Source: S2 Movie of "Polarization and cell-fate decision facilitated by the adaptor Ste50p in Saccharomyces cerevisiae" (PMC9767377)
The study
The authors expose yeast to mating pheromone (α-factor), to which cells can respond by growing a mating projection called a shmoo. They follow single cells by time-lapse microscopy to study where the pheromone-signalling adaptor Ste50p is located and how much of it is present.

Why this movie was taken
It is one of the single-cell time-lapses of wild-type Ste50p. The strain described is ste50Δ bar1Δ carrying GFP-tagged STE50 on a low-copy centromere plasmid under its natural promoter. The left panel appears to be Ste50p-GFP epifluorescence (white, brighter where there is more protein) and the right panel DIC of the same field, showing cell shape; the panels are not labelled. Images in this experiment were taken every 10 min over 8-12 h; this file has 12 frames, with no clock or scale bar in the frames seen. The α-factor dose for this movie is not stated (2 µM in most of the study's time-lapses).

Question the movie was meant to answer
How is Ste50p distributed in the cell over time under pheromone, and how does its distribution relate to any change in cell shape?

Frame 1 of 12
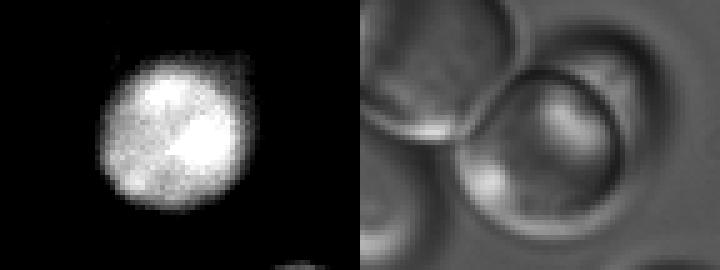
This budding yeast cell is a haploid that senses a mating partner's α-factor through the receptor Ste2. From other work, receptor activation frees Gβγ, which recruits the Ste5 scaffold and Cdc42-activated Ste20 to the membrane and drives the Ste11–Ste7–Fus3/Kss1 kinase cascade. Ste50p binds the MAPKKK Ste11 and helps bring it to the membrane through Opy2 and Cdc42. The output is mating-gene expression, G1 arrest and growth focused at one cortical site, the shmoo. Without Bar1, the cell cannot degrade α-factor, so the stimulus persists. The tagged Ste50p is the cell's only copy, and the movie asks whether it gathers where growth polarises and whether its amount changes.

For now the cell is unpolarised: it is nearly round, with no projection. Ste50p-GFP fills much of the interior, with one large saturated region on one side and two smaller enrichments near the periphery. There is no distinct cortical crescent, and these patches cannot be assigned to an organelle without a marker; saturation also hides differences within the largest one. The neighbours pressed against it show little or no signal, probably because they lost the plasmid or carry less of it. The dim, partly hidden body alongside could be a bud or another cell, so cell-cycle stage is uncertain.

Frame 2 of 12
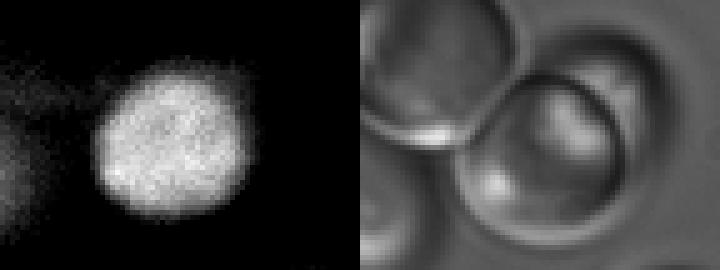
Ste50p has gone from patchy to nearly uniform through the cell interior, while a patch now stands out at the edge facing the lower-left neighbour. At that edge the adaptor is roughly 15–20% above the rest of the cell's rim at the same depth, and no other stretch matches it. The dark gap between the cells carries no neighbour light that could explain it. This is where and how recruitment through Opy2 and Cdc42 at an incipient polarity site would look. It is a single image of modest contrast, so it is a candidate rather than proof of polarisation.

The large saturated region and the patch near the top are gone, leaving a grainy, diffuse pool. If the frames are the stated 10 min apart, diffusion could easily disperse a soluble adaptor; local turnover or movement out of focus could also remove the patches. Their loss does not establish a fall in total Ste50p, because the first frame was saturated there and display scaling may differ.

The cell remains nearly round, with no projection, so any polarity site here precedes a visible change in shape.

The lower-left neighbour now gives weak signal, so plasmid loss is less secure as its explanation; low expression, autofluorescence or scaling could also account for it.

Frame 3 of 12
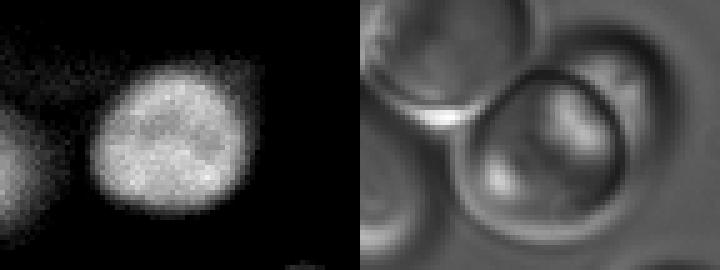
Ste50p remains mainly an internal pool, but it is no longer even: two dimmer zones now lie in the upper half of the cell, while the lower half stays brighter. The zones are probably organelles that exclude the adaptor, such as vacuole lobes, coming into the focal plane. They do not clearly line up with the refractile bodies in DIC, so without a marker their identity is open. Local loss of Ste50p is a less likely cause, since a soluble protein should refill a cytosolic gap well within 10 min.

The edge patch facing the lower-left neighbour has faded into the rim. It was therefore not a stable cap, but this does not rule out a polarity site, because from other work Cdc42 clusters in mating yeast appear, disappear and relocate before one settles (PMC10569529). The cell is still rounded in DIC, with no projection. The Ste50p outline is about 6% longer than in the last frame along the axis through that edge; this is too small to call polarised growth from one interval.

The lower-left neighbour's signal is stronger again, which further weakens plasmid loss as the explanation there. It may be accumulating Ste50p, although focus or scaling could contribute.

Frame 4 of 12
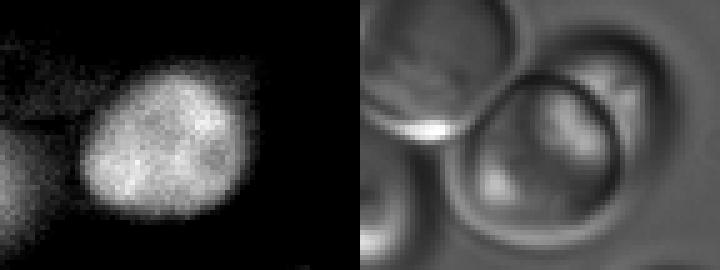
The cell is now lengthening toward its lower-left side, as expected if a polarity site there has begun to direct growth. The Ste50p outline is about 15% longer than at the start while its width is unchanged, and the lower-left end has become narrower and more angular. The long axis runs through the edge where the frame-2 patch sat. The DIC body is still rounded, with a closed bright rim at that end, so this is an early bulge rather than a shmoo. Deformation against the neighbours could contribute.

Ste50p is uneven again, with moderate enrichments at nearly opposite sides of the cell: one behind the lengthening lower-left end and one along the upper-right side, where the partly hidden body overlaps. Both are broad and lie inside the cell rather than forming a thin cortical cap. They could be cytoplasm crowded between organelles or thicker regions of cell; the lower-left one could also include recruitment toward the growing end, but the upper-right one has no matching outgrowth.

The two dimmer zones remain in roughly the same places, which strengthens the view that they are organelles excluding Ste50p, perhaps vacuole lobes, though no marker confirms this. The lower-left neighbour's signal is little changed.

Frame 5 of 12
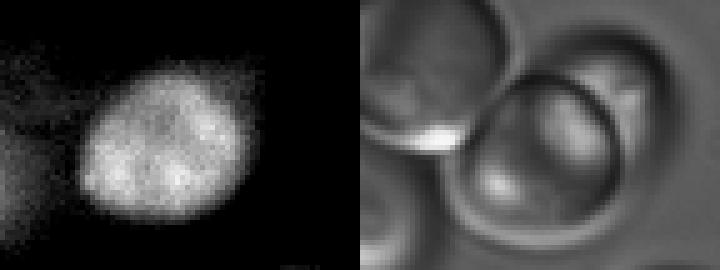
The cell keeps extending slowly along the same lower-left axis while Ste50p rearranges inside it. The outline is now nearly a fifth longer than at the start without being wider, so the lower-left end is holding its direction as a polarity site would. The closed bright rim in DIC is still curved at that end, so a formed shmoo is not established.

The Ste50p patch behind that end has lasted two frames, making it the most persistent so far. However, a second patch has appeared at the bottom centre and the right side stays bright, so the adaptor is concentrated in three broad interior regions. Cytoplasm packed between shifting organelles explains that pattern better than a single membrane cap. At the rim itself the lower-left end is only slightly enriched, and light from the neighbour could supply that.

The upper dim zone remains, but the right-hand one has largely filled in. That weakens my reading of both as stable organelles; the right-hand one may have moved or left the focal plane.

The lower-left neighbour's signal has weakened, making sustained accumulation there less likely.

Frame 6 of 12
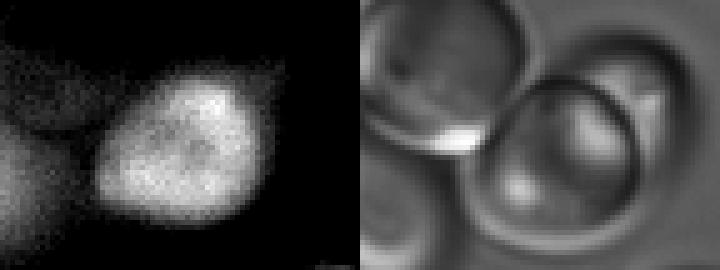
The cell is still extending at its lower-left end, now about a fifth longer than at the start, but Ste50p is not concentrated there. Its strongest enrichment has shifted to near the upper-right edge, close to the partly hidden body, and joins a bright band down the right side. The lower-left and bottom patches have blended into one broad interior zone, and the pointed lower-left end is dimmer than the cytoplasm behind it. Outgrowth and the brightest Ste50p are therefore on opposite sides. Growth at a site evidently does not need a strong, lasting adaptor patch visible at this resolution.

The upper-right patch is broad, moves within that side and has no outgrowth near it, so dense cytoplasm displaced by organelles is more likely than recruitment. A dim zone persists through the middle and upper left, consistent with an organelle excluding Ste50p. In DIC the lower-left rim has become more angular and narrower, although no distinct projection stands out.

The lower-left neighbour's signal is unchanged once the drift that exposes more of it is allowed for.

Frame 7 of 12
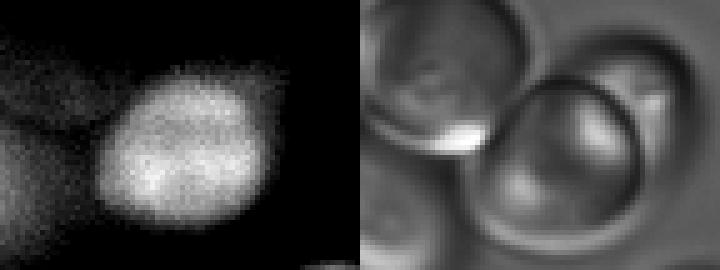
The cell's extension pauses in this interval, with its length essentially unchanged and the lower-left end slightly blunter in outline. It has not gone back to round: it remains about a fifth longer than at the start, and its axis is the same. A focal shift or a lull in secretion at that site could both give such a pause.

Ste50p has redistributed again, and the upper-right enrichment has not held. That region has faded to moderate signal, while the strongest signal now forms two broad interior patches low in the cell, left and right, below a dim band. The lower-left rim itself is the dimmest it has been relative to the rest of the edge, so no adaptor cap marks the growing end; a mobile cytoplasmic pool remains the better reading for the interior patches.

The lower-left patch recurs near one refractile body, but both refractile bodies have hardly moved in DIC while the Ste50p pattern changed. My explanation of cytoplasm displaced by organelles is therefore less secure; organelles invisible in DIC or a small focal shift could contribute.

The bright DIC rim on the side facing the neighbours has begun to fade. The partly hidden body carries only faint signal; because a bud would normally share its mother's cytosolic Ste50p, it is probably a separate cell.

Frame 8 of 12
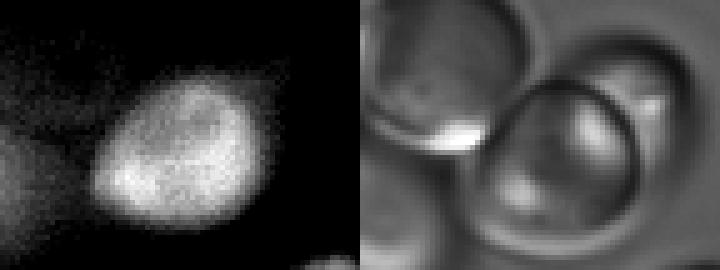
Ste50p has become more concentrated behind the lower-left end of the cell, which is pointed again after the brief pause. The patch there is the strongest yet on that side and lies on the growth axis, about 17% above other regions at the same depth. This could be adaptor supplied to or retained near a Cdc42 and Opy2 site. However, the patch remains broad and interior, the rim at the tip is only marginally enriched, and a second bright band runs up the right side, so Ste50p still does not mark one axis.

The cell is now a little over a fifth longer than at the start. In DIC the bright rim on the neighbour-facing side, a closed curve in the early frames, is faint, so the cell can no longer be called rounded there, though no separate projection stands out.

The upper half is dimmer again, with hollows left of centre and toward the upper right, much as in frames 3 and 4. Their return revives the idea of vacuole lobes or other organelles excluding Ste50p and moving through the focal plane, with adaptor-rich cytoplasm around them. A change in focus could produce the same contrast.

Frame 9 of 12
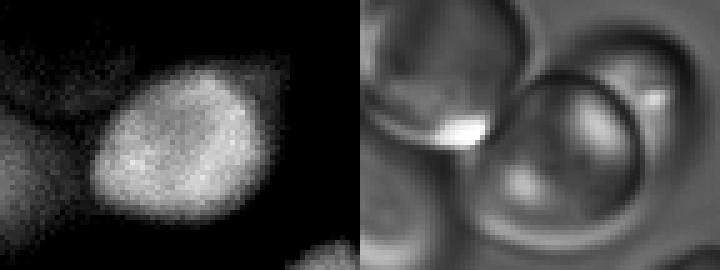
The cell continues to lengthen, now by about a quarter over its first-frame length, even though the Ste50p patch behind its lower-left end has shrunk and weakened within one interval. Extension without that patch shows that the shape change does not depend on a visible local build-up of Ste50p at each moment. The patch again looks transient, whereas the growth axis has held for six frames.

The adaptor now forms a broad, uneven surround, strongest down the right side and along the lower right, around one dim central-to-upper-left zone. The two hollows of the last frame have probably merged or shifted in focus. This arrangement fits cytoplasm wrapped around a large excluding organelle, perhaps a vacuole, better than cortical recruitment, because the bright arc is several times thicker than a membrane-bound rim would appear.

Peak signal is lower, but redistribution or focus could explain that without loss of Ste50p. In DIC the closed rim that bounded the lower-left side early on is no longer visible beside the neighbours, and the lower edge runs toward a corner, consistent with a tapered end partly hidden in their shadow.

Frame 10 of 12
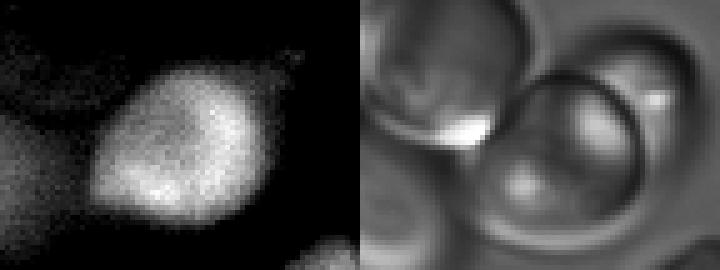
The lower-left end narrows markedly while the cell keeps lengthening, so growth is being focused at one site rather than spread over that side. The strongest nearby Ste50p patch lies behind this end along the bottom, not at its tip, so the adaptor is not visibly capping the growth site. The neighbour-facing DIC rim is still missing at this corner, which agrees with a taper there although shadow hides its exact edge.

Ste50p has become more unevenly distributed again. It forms a broad crescent through the right side and bottom of the cell, while the dim zone now extends almost to the upper-left edge. That zone has lasted two frames, which supports a large excluding organelle, probably a vacuole, pressing adaptor-rich cytoplasm to the opposite side. It still carries clear signal, as expected if widefield light from cytoplasm above and below it is included, though a focal change could also alter the contrast. The return of a bright peak suggests that the lower peak in frame 9 was not a lasting loss of Ste50p.

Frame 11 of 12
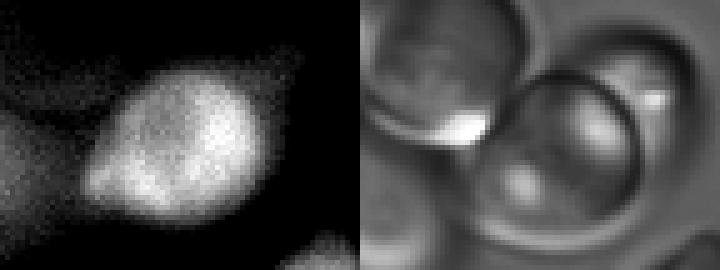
The cell's polarised extension has sharpened into a small nub at the lower-left end, with a slightly concave upper flank, while the opposite side has barely moved. Growth toward this side has been building since about frame 4. The new step is that it takes a projection-like form, with the cell now about a third longer than at the start and no wider. This is best read as an emerging shmoo, probably driven by Cdc42 directing secretion to one cortical site. In DIC the lower-left flank stays open beside the neighbours, which is compatible with a nub there but does not show its edge.

Ste50p reaches into the nub at about the cell's median level, as a shoulder below the stronger interior patch rather than a separate cap. Neighbour light now fills the gap between the cells and contributes perhaps a fifth of that signal. Because a thin nub filled only with cytoplasm should look dimmer than the thick body, modest enrichment at the tip remains possible. The strongest Ste50p is inside on the right.

The dim zone has become a compact oval with adaptor signal returning along its upper-left edge, consistent with an excluding organelle that has shifted, perhaps a vacuole.

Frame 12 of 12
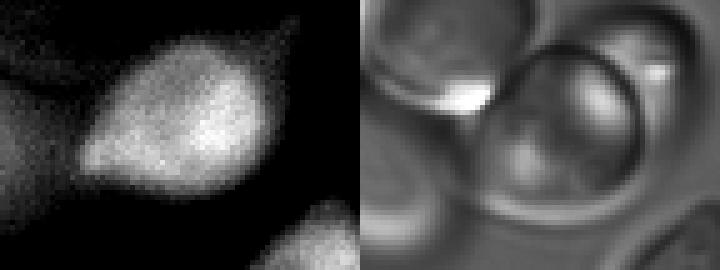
The cell ends with a teardrop shape: its lower-left end has narrowed a little further and extended slightly, along the same axis it has kept since about frame 4. Over the movie the Ste50p outline has lengthened by about 37% at nearly constant width, and the end has tapered to about half its early width close to the tip. Steady growth confined to one end is what an early shmoo would produce. Neighbour contact may shape the taper, but the lasting direction and narrowing make overlapping light alone an unlikely cause. In DIC the flank facing the neighbours is open and shadowed, so the projection is not outlined separately.

Ste50p fills the tip at about the cell's median level, with a faint local rise at the end and only a shallow dip behind it. Some of this is neighbour light, so slight tip enrichment is possible but not shown; there is no strong cap. The strongest Ste50p is still a broad interior patch on the opposite side, next to a dim zone that has spread and softened, perhaps a vacuole shifting in focus.

Overall, this cell shows a brief edge patch in frame 2 at the side that later grows out, then gradual polarised extension with a mobile, mainly internal Ste50p pool. Widefield images could miss a small membrane-bound fraction.

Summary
From other work, α-factor acts through Ste2 and Gβγ on the Ste11–Ste7–Fus3/Kss1 cascade, with Ste50p linking Ste11 to the membrane via Opy2 and Cdc42. Without Bar1, the cell cannot degrade the pheromone. Times assume 10 min per frame; there is no clock, and the file may be subsampled.

At 0 min (frame 1) the rounded cell held patchy, partly saturated Ste50p. By 10 min the pool was nearly uniform except for an edge patch at the lower-left side, about 15–20% above the rest of the rim, which had faded by 20 min. From about 30 min (frame 4) the cell lengthened along the axis through that edge: about 15% at 30 min, 20% at 50 min, a pause at 60, a quarter at 80 and 37% at 110, with almost no change in width. The end narrowed from 90 min, became a nub at 100 and a teardrop taper at 110. This is probably early shmoo growth. DIC agrees in part: the closed lower-left rim of the early frames fades from about 60 min and is lost by 80 beside the neighbours, but no separate projection is outlined. Meanwhile broad interior Ste50p enrichments came and went, and from 80 min adaptor-rich cytoplasm mostly surrounded one dim zone, probably a vacuole.

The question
The movie answers partly. Before any clear shape change, Ste50p gathers briefly at the edge that later grows out (frame 2). That fits a patch marking the incipient site, and another movie of the study shows a similar brief rim patch before a cell points there. It is one frame, so coincidence cannot be excluded. During outgrowth, broad patches recur behind the growing end (frames 4, 5 and 8), but extension continues when they are absent (frames 6 and 9). In frame 12 Ste50p fills the tip at about the cell's median level while its strongest patch lies on the opposite side. I therefore see a transient early patch and no strong, lasting cap. Neighbour light near the tip and widefield blur limit this reading, and the movie ends before a mature shmoo. Total amount cannot be judged: frame 1 is saturated and display scaling is unknown. The displayed mean is roughly steady from frame 3.

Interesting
1. The growth direction holds from about frame 4, toward the gap beside the lower-left neighbour. From other work, cells in uniform pheromone also polarise along a single axis (PMC4831791), so an internal choice or inherited landmark could set it; contact or local pheromone could also orient it. Confidence in the direction is high, in its cause low. Isolated cells, controlled gradients and a Cdc42-GTP or Bem1 marker imaged every 1–2 min would separate these and test whether the frame-2 patch is the polarity site.

2. Ste50p signal differs between cells: the lower-right neighbour, partly in view, is bright by frame 12, the partly hidden cell stays dim, and the lower-left neighbour falls by about half after frames 3–4. Plasmid copy number could cause differences between cells, though focus and overlap contribute. Confidence is moderate that signal differs, low about why. An integrated STE50-GFP with a constitutive red reporter would test it, and would show whether dose affects response.

3. The cell shows no clear new bud throughout, and one end tapers instead. Over 110 min that would fit pheromone-induced G1 arrest, but its starting stage is unknown, a bud could be hidden, and a very early bud could at first resemble the nub. Confidence is low to moderate. A Whi5 or septin marker, with an untreated control, would test it.

